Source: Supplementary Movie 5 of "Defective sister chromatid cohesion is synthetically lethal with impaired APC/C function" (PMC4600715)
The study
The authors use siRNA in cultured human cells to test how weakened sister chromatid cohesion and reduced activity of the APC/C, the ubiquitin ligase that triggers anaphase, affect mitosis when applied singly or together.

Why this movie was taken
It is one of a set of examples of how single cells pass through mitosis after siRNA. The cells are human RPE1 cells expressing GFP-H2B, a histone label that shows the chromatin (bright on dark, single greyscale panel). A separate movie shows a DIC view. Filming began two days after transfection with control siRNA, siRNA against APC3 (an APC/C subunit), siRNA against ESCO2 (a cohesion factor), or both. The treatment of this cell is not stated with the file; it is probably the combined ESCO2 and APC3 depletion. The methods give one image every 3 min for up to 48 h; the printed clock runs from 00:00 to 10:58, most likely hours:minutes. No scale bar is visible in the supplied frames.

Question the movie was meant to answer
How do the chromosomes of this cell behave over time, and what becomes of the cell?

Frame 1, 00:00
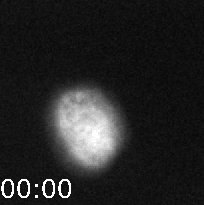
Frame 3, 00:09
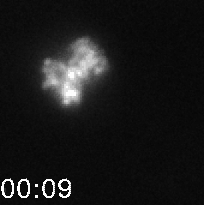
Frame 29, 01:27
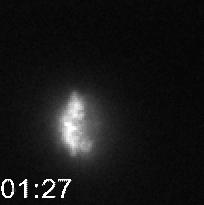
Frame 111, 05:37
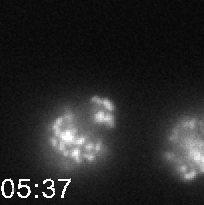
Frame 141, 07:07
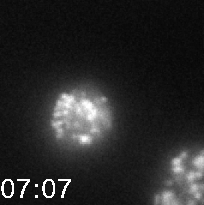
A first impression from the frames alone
Chromosomes escape mainly from one face of the plate for the first several hours. Seen: at 01:03 a piece already juts from one end of the plate, and at 01:27 a clump sits at that same end. From 02:03 to 06:01 (frames 40, 60, 80, 100, 111, 119) the separated bodies lie almost only on that side, while the rest stays as one mass. Clear outliers on both sides appear only later (frame 199, 10:01). Established: cohesion fatigue parts sisters toward opposite poles, so it should yield outliers on both sides. Inference: the first escapers may be whole chromosomes stranded near one pole, the spindle may be asymmetric or off-centre, or chromatids drawn the other way may be hidden in a main mass that has shifted toward the second pole. This bears on whether the first loss of alignment is cohesion fatigue at all. The notes treat the escape as fatigue and do not discuss its one-sidedness.

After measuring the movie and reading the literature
One-sided chromosome scatter, partly a viewing effect
In one dying cell, the first apparent one-sided loss of chromosomes is probably mostly the whole group tipping in a flat image, while a later two-hour one-sided scatter is visible in the image but its cause cannot be told from this film.

When cohesion fails under spindle pull, sisters should part toward opposite poles. The first reader saw pieces leave one face of the plate for hours and asked whether this is cohesion fatigue. That cannot be decided here: the film has no pole or centromere marker, no z-stack is described, and only one cell of this fate was filmed.

The early one-sidedness is weak evidence of escape. Off-plate light is nearly balanced until 01:21 (+0.02 to +0.16), and the piece at 01:03 is gone by 01:09-01:21. From 01:27 to 02:09 the light becomes right-sided (+0.19 to +0.48), then the bar opens into a disc with radial arms (aspect 1.02-1.23). I infer that the plate tips. In Movie 3, one of one other scattering cell, the same shape change gives +0.38 to +0.61, and the paper reads its later division as a rotated spindle. The normal cell, one of one, stays at -0.07 to -0.13. A simulated tilted disc reaches such values, but only if focus lies off its centre, which I could not measure; with centred focus it gives at most +0.11. Also against tilt alone, sharp signal is right-sided (up to 0.19 versus 0.01) and one discrete body stands off the plate at 01:51-02:03 without a visible partner.

The later one-sidedness holds in the image. From 03:31 to 05:37 I count 102 upper-right and 9 lower-left detections, present in 22 and 7 of 22 frames. These are a few bodies counted repeatedly. I expected the opposite ones to be out of focus, but they are fainter and not broader, so that idea failed its test. From 05:43 to 06:19 counts are 9 and 11, though segmentation absorbs part of the upper-right lobe. Opposite bodies are visible from 03:55 and clear at 04:37 and 06:01-06:07, so two-sided outliers do not wait until 10:01.

For this later window, ordinary scattering with partners merged into the main mass or outside the focal plane remains my first choice (about 50%), ahead of a real polar bias (20%), unseparated chromosomes (15%) and an asymmetric spindle (15%). In RPE1 with both depletions most fixed spreads have separated chromatids (Fig. 4f), which favours fatigue in the population but does not identify these bodies.

The nearest result is PMC3149067: a few masses leave first, then wider scatter and rotation. Fig. 6a shows this cell, including upper-right bodies at its 3:24 panel, without comment on side. What remains new is a two-hour one-sided scatter in one cell. Three-dimensional filming of many cells with poles and centromeres marked is the missing test.

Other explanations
For the later window, 03:31-05:37:
R1. True polar bias of chromatids or chromosomes, e.g. by centrosome age. For: 102 versus 9 in one cell; known bias of unaligned chromosomes in RPE1. Against: same bodies recounted, no pole label, near balance at 05:43-06:19. About 20%.
R2. Whole unseparated chromosomes near one pole, or microtubule detachment. For: the paper allows detachment; early body lacks a visible partner. Against: in RPE1 with ESCO2+APC3 siRNA most spreads show separated chromatids (Fig. 4f), though at two days and not in this cell; related scattered cells have single chromatids off the plate. Untested here. About 15%.
R3. Off-centre or asymmetric spindle. For: in-focus mass left of the cell centre at 02:03 and still left or lower-left at 03:07-04:00. Against: a tipped plate would look the same; poles unseen. About 15%.
R4. Display, camera or bleaching artefact. Against: balanced in Movie 1 and in this cell before 01:27. Very unlikely.

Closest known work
PMC3149067 (opened by passages), nearest: a few H2B masses leave the plate, then more scatter and spindle rotation; single chromatids off the plate; also in RPE1 with a CENP-E inhibitor. Different perturbation; no side count in the passages read; rotation follows scattering there, whereas here apparent tipping and the first body overlap. Left as new: only a two-hour one-sided scatter in one cell, cause unknown.
PMC3492190 (opened by passages): proTAME, a few chromosomes detach, later many go to the poles; no side bias in passages read.
PMC4579388 (opened by passages): unaligned chromosomes favour the old centrosome (RPE1 67.8-71.8% in low nocodazole); concerns alignment, not fatigue.
PMC4536468 (opened by passages): off-centre plates in unequal spindles recentre before anaphase; not fatigue.

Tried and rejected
My first reading, that weak opposite bodies are blurred by focus, failed: they are not broader (2.5 versus 3.0 px); the scale measure may be affected by clustering of upper-right bodies. Calling the whole finding an artefact: withdrawn, because 102 versus 9 for 03:31-05:37 survives. Tilt with focus at the plate centre: does not produce strong asymmetry in simulation. Haze fraction as proof of escape: rejected, Movie 3 gives larger values. Plate-axis fit after 02:15: unstable. Significance test on detections: rejected, recounted bodies and sectors chosen after viewing.

